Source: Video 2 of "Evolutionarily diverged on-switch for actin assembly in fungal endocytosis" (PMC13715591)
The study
The authors compare the related proteins Ldb17 (budding yeast, S. cerevisiae) and Dip1 (fission yeast, S. pombe), and the coat protein Sla1, by deleting their genes and filming tagged endocytic proteins in live cells.

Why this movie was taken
It compares wild-type and deletion cells. Magenta is always fimbrin-mCherry (Sac6, or Fim1 in S. pombe), marking actin filaments at endocytic sites. Cyan differs by row. Row 1 (Figure 2A), S. cerevisiae, Sla1-EGFP (vesicle coat): wild type, ldb17Δ. Row 2 (Figure 2B), S. pombe, Shd1 (Sla1 ortholog, green tag): wild type, dip1Δ. Row 3 (Figure 5A), S. cerevisiae, Pan1-EGFP (late coat): wild type, ldb17Δ, sla1Δ, ldb17Δ sla1Δ. Row 4 (Figure 6A), S. cerevisiae, Las17-EGFP (WASP): same four genotypes. Left-to-right order is taken from the caption; genotypes are not printed. Equatorial epifluorescence, one frame every 2.2 s, 0 to 129.8 s; the clock applies to all panels. Scale bar 2 µm.

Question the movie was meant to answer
Do the lifetime, movement and number of cyan and magenta patches, and their timing relative to each other, differ between wild-type and deletion cells?

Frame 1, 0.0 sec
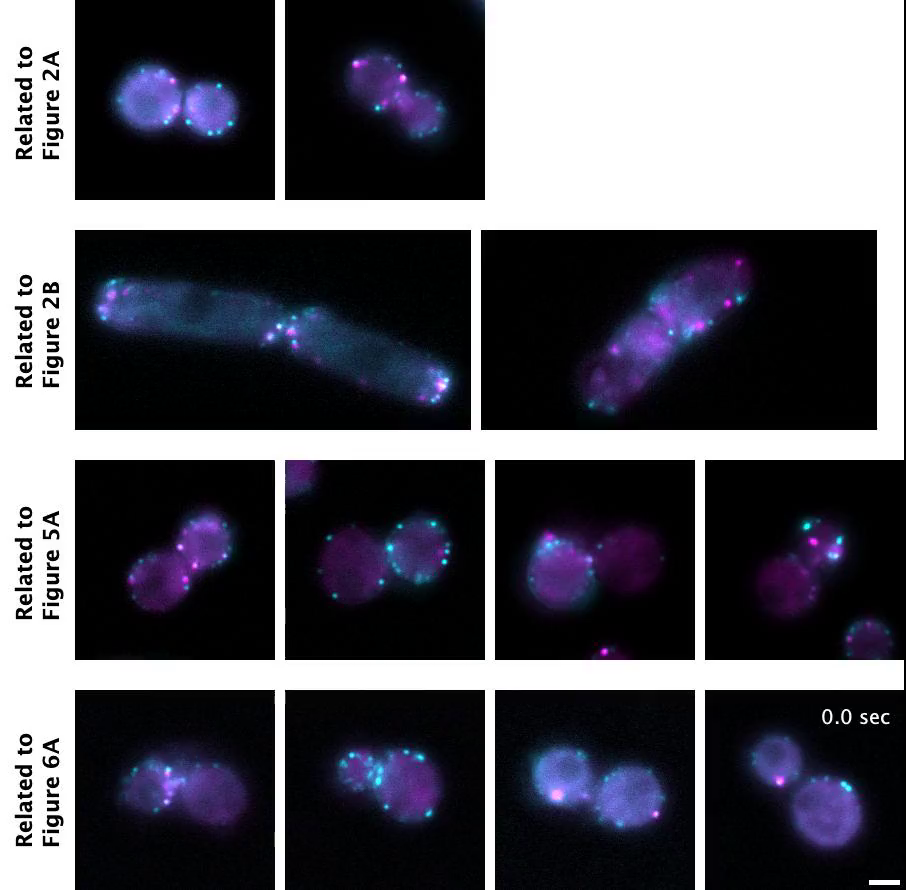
These yeasts are carrying out clathrin-mediated endocytosis, in which each cortical patch is one vesicle being made. From other work, coat proteins such as Pan1 and Sla1 (Shd1 in fission yeast) gather on flat membrane, and the WASP protein Las17 then drives Arp2/3 to build branched actin. Fimbrin crosslinks that network so it can push the membrane inward against turgor, after which coat and actin disassemble. Arp2/3 needs an existing filament to branch from. Dip1 activates Arp2/3 without one, making the first "seed" filaments; the deletions test whether Ldb17 does the same job, and how far Sla1 contributes to starting actin.

In wild-type cells, sites at different stages coexist: some cortical patches carry coat or Las17 alone, others fimbrin alone or both. Wild-type fission yeast concentrates them at its growing tips and at the middle, where it appears to be dividing. The dip1Δ cell has scattered, bright fimbrin patches, largely apart from Shd1. Many Pan1 and Las17 patches in ldb17Δ lack fimbrin, as if waiting for actin. The double mutants show a few large Pan1 or Las17 patches and isolated, intense fimbrin spots, suggesting rare but oversized actin assembly. One frame cannot give lifetimes, so delayed initiation remains a guess.

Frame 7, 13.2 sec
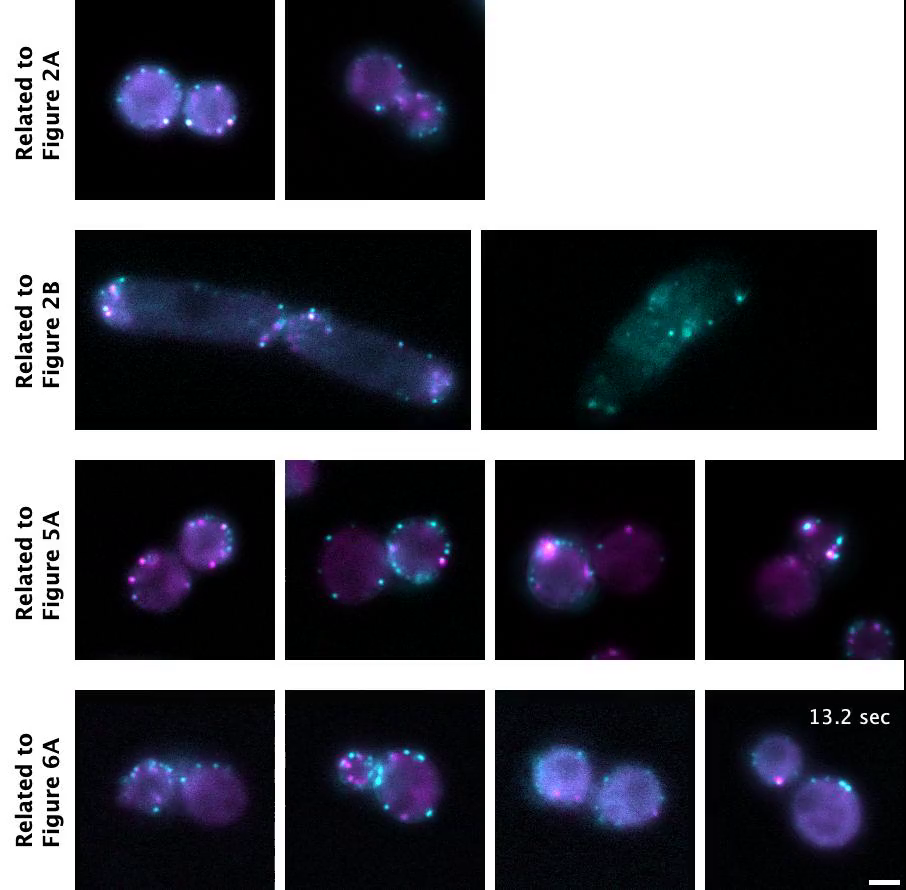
Wild-type sites are moving on to actin assembly within seconds: several Sla1 patches that lacked fimbrin now carry it, while the fimbrin cluster near the neck of the Las17 cell has dispersed as its networks disassembled.

In ldb17Δ the coat waits longer. Sla1, Pan1 and Las17 patches in the mother cells stay in place for all 13 s, many without fimbrin. Yet the bright fimbrin patches in the Sla1-tagged mother disappear, so actin turnover still works, and the slow step is probably making the first filaments. The dip1Δ cell likewise holds Shd1 patches in place; its missing fimbrin is a one-frame channel dropout, not actin loss.

Large actin bursts are not confined to the double mutant. In sla1Δ, fimbrin flares at the neck and fades within about 7 s, another mass builds elsewhere in the same cell, and a large patch in the Las17 cell vanishes. In the Pan1 double mutant, fimbrin now builds on the large persistent coat patches, as expected if late-starting actin overgrows. The Las17 double mutant barely changes.

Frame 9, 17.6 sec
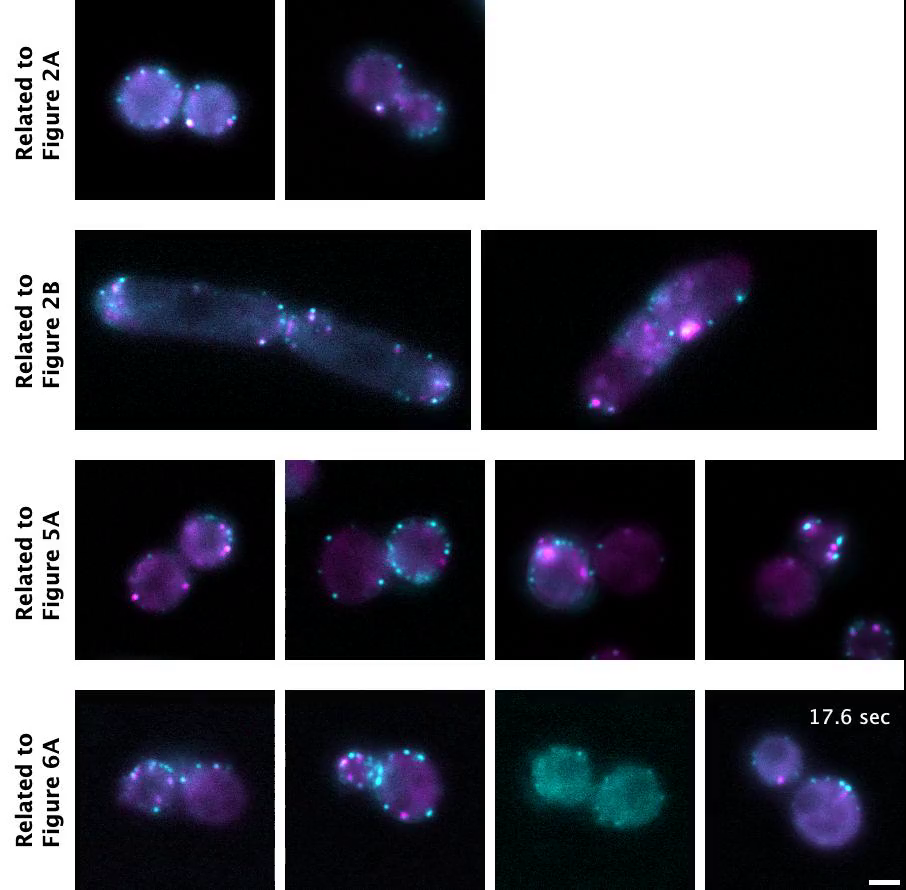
Wild-type fission yeast takes a whole site from coat towards actin here: on the side of one half of the cell, a Shd1 patch that has stood for over 10 s carries strong fimbrin by 15.4 s. By 17.6 s Shd1 is dimmer and the fimbrin lies about 0.25 µm further into the cell, as expected if the vesicle is internalizing and its coat is starting to come off.

The ldb17Δ cells can make the same transition after a long wait. The Sla1 patch on the mother near the neck, coat-only for several frames, now picks up fimbrin. In the Pan1-tagged cell, one bright fimbrin patch fades while neighbouring Pan1 patches stay put. This supports rare initiation, probably with normal growth and turnover once filaments exist.

In sla1Δ, the large fimbrin mass shrinks as another grows beside the neck. The dip1Δ fimbrin mass overlaps a broad Shd1 patch; nearby Shd1 patches still lack fimbrin. In the Las17 double mutant, a short fimbrin streak appears beneath the mother's paired Las17 patches from about 15 s, yet both stay in place, so filaments close by do not by themselves clear them. The Las17-tagged sla1Δ cell drops only its fimbrin channel.

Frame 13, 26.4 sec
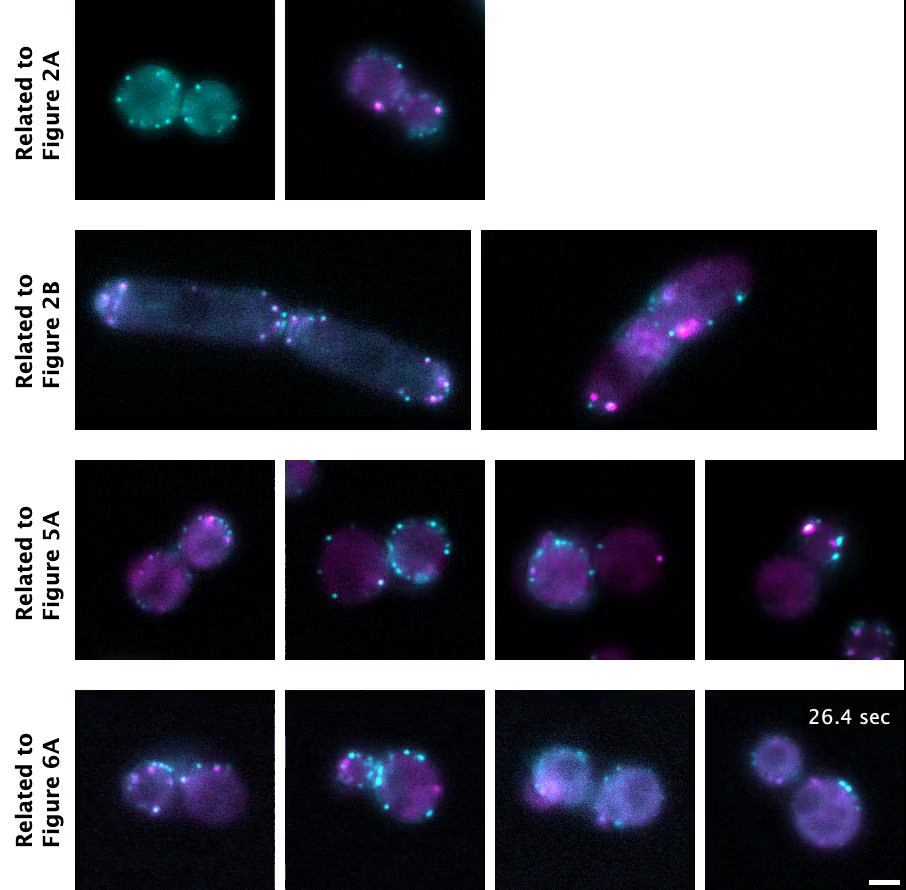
Wild-type fission yeast now runs the coat-to-actin sequence at both tips. Shd1 patches that were almost coat-only gain fimbrin within about 4 s and are largely fimbrin by 26.4 s, so actin follows promptly and the coat then leaves.

In ldb17Δ, the Sla1 site near the neck completes the same exchange, keeping fimbrin as Sla1 fades, while a bud patch newly acquires fimbrin. Sites that do start can therefore go on to lose their coat, which strengthens the case for slow initiation. Most Las17 patches in ldb17Δ still wait in place. The dip1Δ cell likewise holds a Shd1 patch near one tip without actin, while fimbrin builds at the opposite tip.

In sla1Δ, both large fimbrin masses in the Pan1 cell disperse, whereas one grows along the edge of the Las17 cell. In the Pan1 double mutant, fimbrin intensifies at one coat cluster. At another it is lost from the bright Pan1, leaving a smaller focus that moves away with only a trace of Pan1, so that burst probably served one site within an unresolved cluster. In the Las17 double mutant, the fimbrin patch by the neck shrinks and weak fimbrin appears on the mother beside the neck by about 22–26 s, while the bright Las17 patches do not move.

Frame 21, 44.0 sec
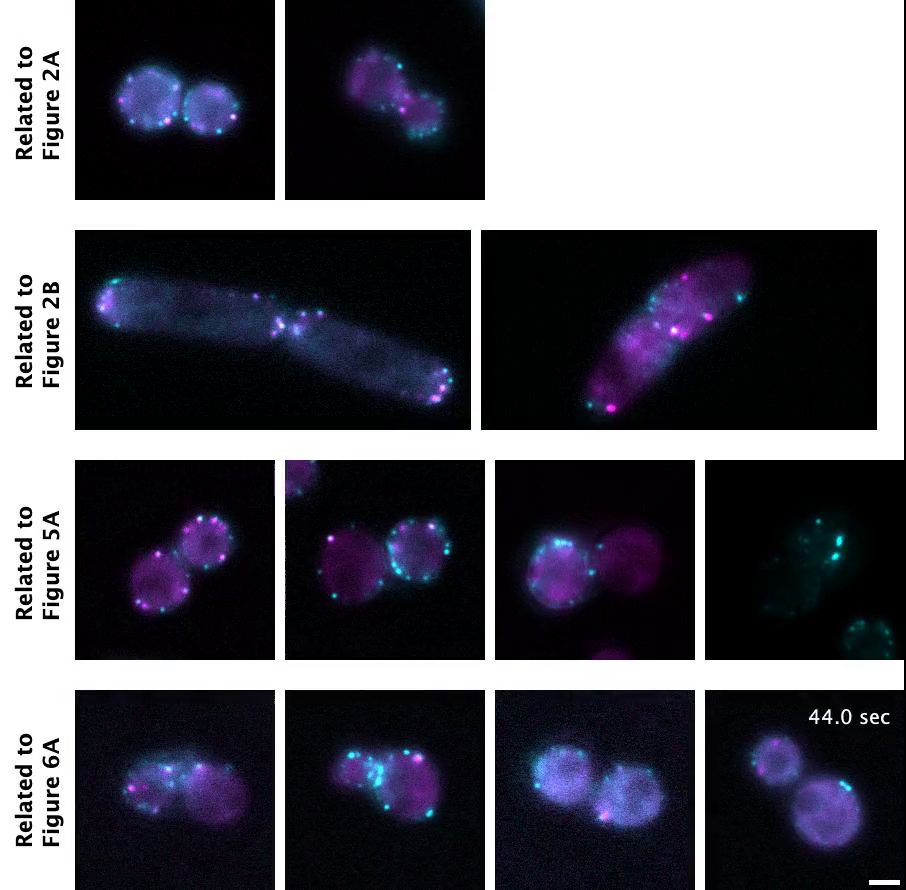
Wild-type fission yeast now starts actin at its division site: the bright Shd1 patches there, in place since about 24 s, begin to gain fimbrin at 31–35 s and are strongly fimbrin-positive by 40–44 s, while new Shd1 patches form at one tip. Actin therefore follows this coat by roughly 10 s.

In ldb17Δ, a Las17 patch that had waited on the mother since before 26.4 s gains intense fimbrin around 33 s. By 44 s Las17 is fading and fimbrin sits slightly inward, consistent with internalization. A Pan1 patch waiting on the mother also acquires fimbrin, while its neighbours and the Las17 patches at the neck still wait. Sites thus start one by one, as expected if rare, chance seeding is limiting.

In dip1Δ, the large fimbrin mass breaks down into smaller patches, while a Shd1 patch near one tip remains without actin.

In sla1Δ, another fimbrin burst swells and fades while many Pan1 patches persist. In the Pan1 double mutant, the earlier burst disperses together with most of the Pan1 in its cluster, as fimbrin reaches both remaining clusters by 41.8 s; its fimbrin channel drops out at 44 s. Las17 patches in the double mutant mother remain stalled, and the weak actin beside its neck fades by about 40 s.

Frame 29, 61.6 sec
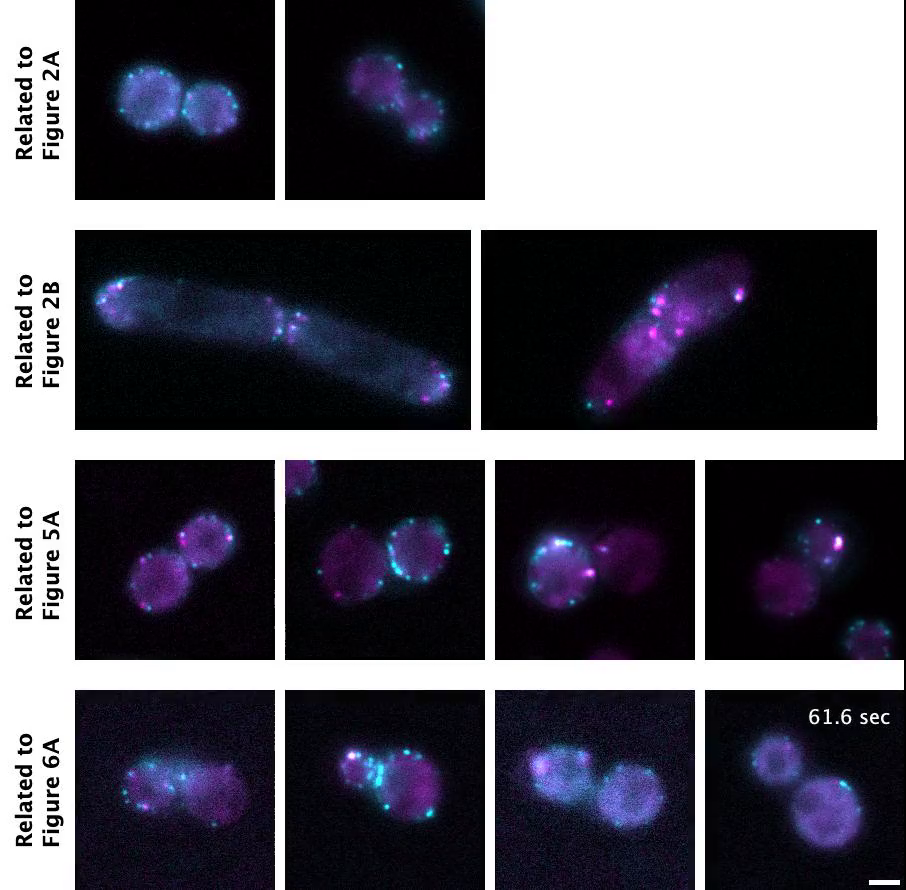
Once actin starts at a stalled site, the rest of the sequence can run quickly, so the deletions mainly lengthen the wait. In ldb17Δ, a Pan1 patch that waited on the mother gains fimbrin by 55 s and is almost fimbrin-only by 59 s. A Las17 patch in the bud turns strongly fimbrin-positive by 59–62 s, while those at the neck still wait. In dip1Δ, the Shd1 patch long stalled near one tip finally gains fimbrin at about 59 s, supporting a shared delay in seeding.

In the Pan1 double mutant, two neighbouring coat clusters that had acquired fimbrin together now part ways. One loses its Pan1 as fimbrin swells, leaving an actin mass by 53 s that then disperses. The other sheds only a small fimbrin-rich piece by 53 s, and its main body ignites from 55 s. Actin can therefore clear these coats, and one cluster probably holds several sites that fire separately. Perhaps filaments from the earlier bursts seeded the later one, though coincidence is possible.

In sla1Δ, stalled Pan1 patches near the neck acquire fimbrin, and new masses appear in the Las17-tagged cell. Las17 on the double-mutant mother remains stalled.

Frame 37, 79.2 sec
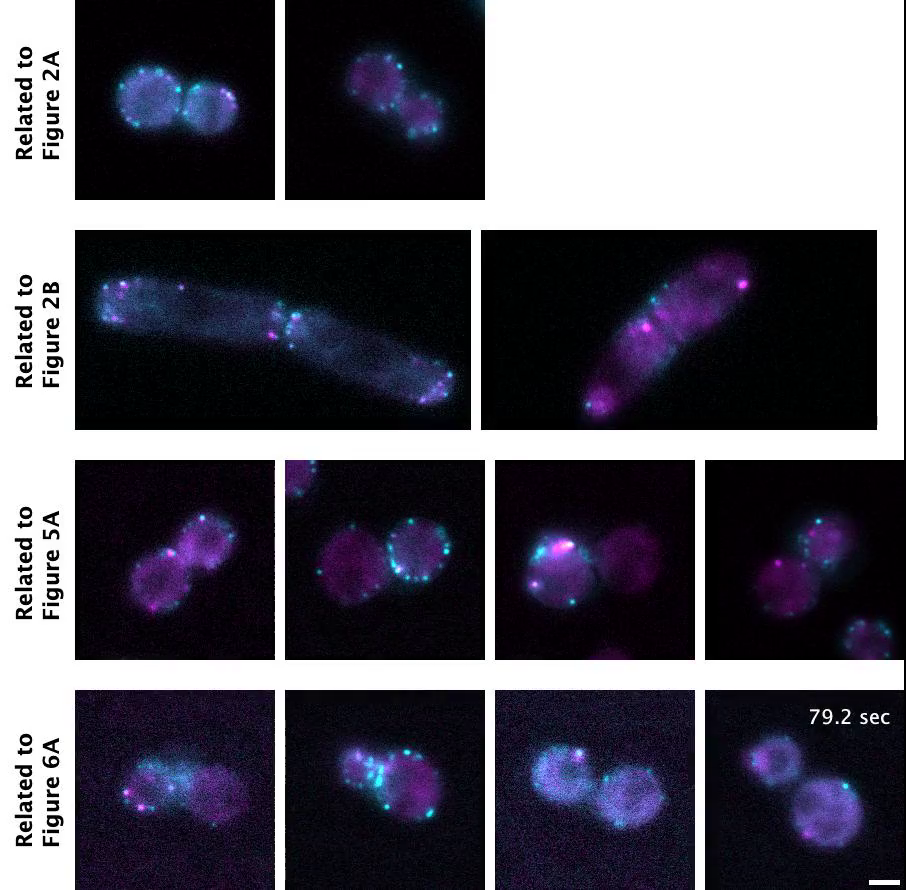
The interval shows that seeding and coat release can separate after a delayed start. In ldb17Δ, a Pan1 patch beside the neck gains fimbrin by 68 s, is almost fimbrin-only by 70 s and has gone by 77 s, so its actin assembles and turns over quickly. In dip1Δ, however, the tip site that gained fimbrin near 59 s keeps Shd1 until about 77 s, so a quick sequence after seeding does not hold for every site. Its Shd1 dips by 66 s and recovers by 73 s, which favours several unresolved sites firing in turn, though slow, unproductive actin remains possible. At the opposite tip, fimbrin builds beside a Shd1 patch that stays put. The Sla1-tagged ldb17Δ cell has almost no fimbrin patches at 68–77 s although its Sla1 patches persist, whereas wild type keeps about ten: a lull expected if starts are rare.

In sla1Δ, the fimbrin mass near the neck is lost by 68 s. Another travels along a bright Pan1 strip from one end towards the other, and Pan1 disappears behind it, so actin clears neighbouring sites in sequence. A separate waiting Pan1 patch gains fimbrin by 77 s. In the Pan1 double mutant, the second cluster completes its burst, losing Pan1 and then fimbrin. The Las17 double mutant again builds actin in both mother and bud around 77–79 s, away from the mother's stalled Las17; one of its two bright Las17 patches there fades in place.

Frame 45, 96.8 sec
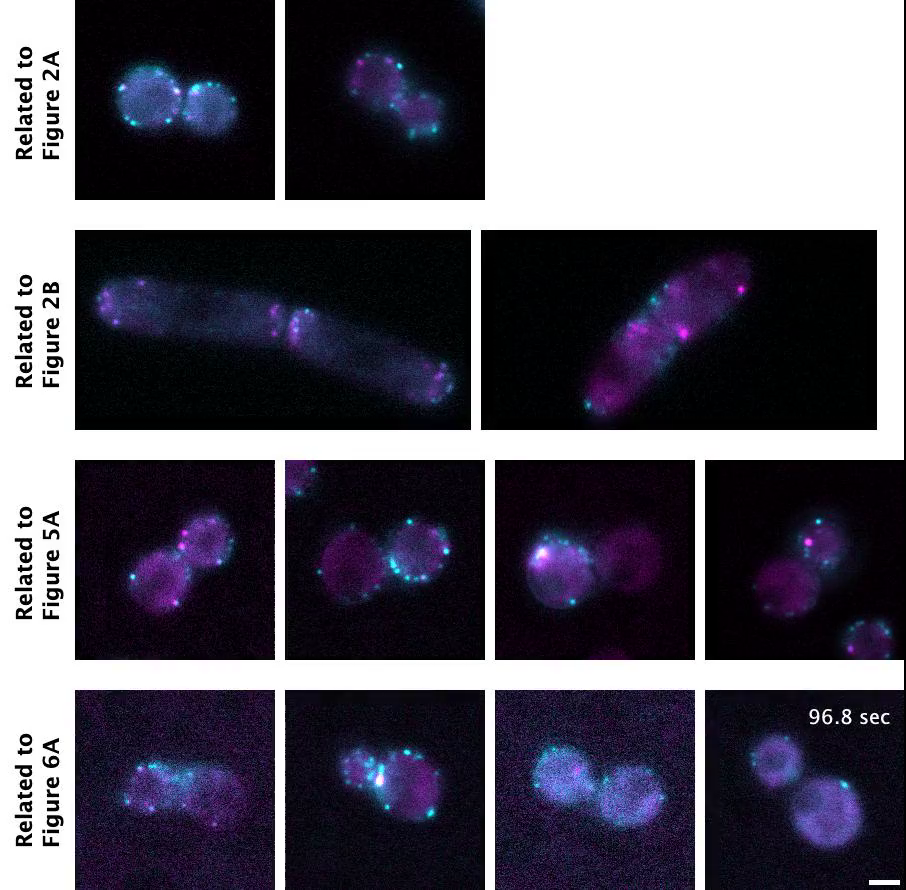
The Las17 patches waiting at the ldb17Δ neck finally start actin: one gains intense fimbrin at about 88 s, after standing there since the movie began, and still holds Las17 at 96.8 s. Having Las17 in place for almost 90 s was therefore not enough to begin assembly, as expected if making the first filament is the rare step. A Pan1 patch near the neck in ldb17Δ also fires, its fimbrin rising by 86–88 s and gone by about 95 s. Wild-type fission yeast instead converts its Shd1 patches at the division site promptly, by 86–88 s.

In sla1Δ, actin finishes at the far end of the cleared Pan1 strip by about 90 s, while fimbrin builds at the adjacent coat by 88 s and then persists. Neighbour-to-neighbour seeding could explain this, though chance firing remains possible.

In dip1Δ, one mid-cell mass disperses and another forms on the opposite side by about 95 s, while a tip Shd1 patch still waits. In the Pan1 double mutant, the mother's actin burst fades as one grows in the bud. The Las17 double mutant's new actin has dispersed, leaving the mother's Las17 stalled.

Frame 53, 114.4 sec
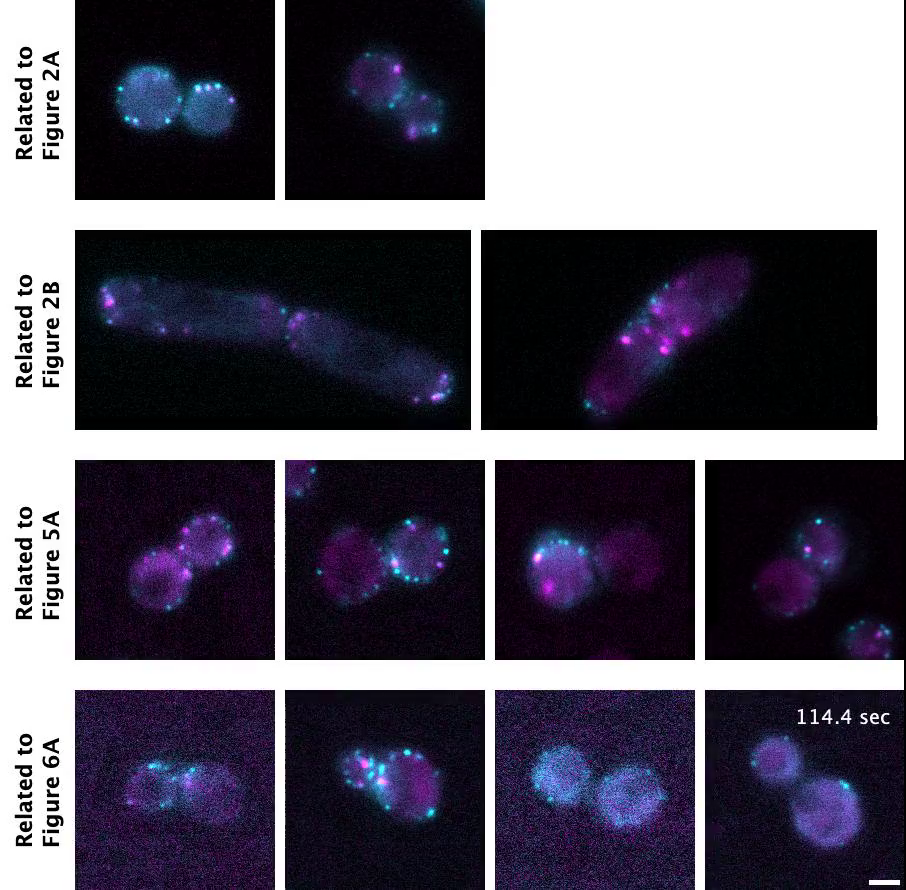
The sla1Δ cell now takes one isolated, waiting Pan1 patch through the whole sequence. Fimbrin builds on it from about 99–103 s while it stays at the membrane, Pan1 fades from about 106 s, and both are essentially gone by 110–112 s. A larger fimbrin mass that peaks deeper in the cell at 112–114 s is not this vesicle: it is already forming nearly 2 µm away at 103 s, while the patch still holds its own fimbrin. It carries little Pan1 and is probably a separate burst seen out of focus. On the Pan1 strip, the older mass shrinks to a small spot.

In ldb17Δ, a Sla1 patch on the mother that has stood and brightened since the movie began makes the exchange at last, gaining fimbrin by 103 s and becoming fimbrin-dominated by 112 s. A Pan1 site near the neck fires at about 106 s but still holds Pan1 at 114 s. The Las17-tagged cell's neck burst fades, and its Las17 begins to leave some 20 s after fimbrin arrived, as fimbrin appears in its bud.

In dip1Δ, several mid-cell sites start actin together while a tip Shd1 patch still waits. That clustering hints at seeding by neighbours' filaments, but does not prove it. Las17 in the double mutant mother remains stalled.

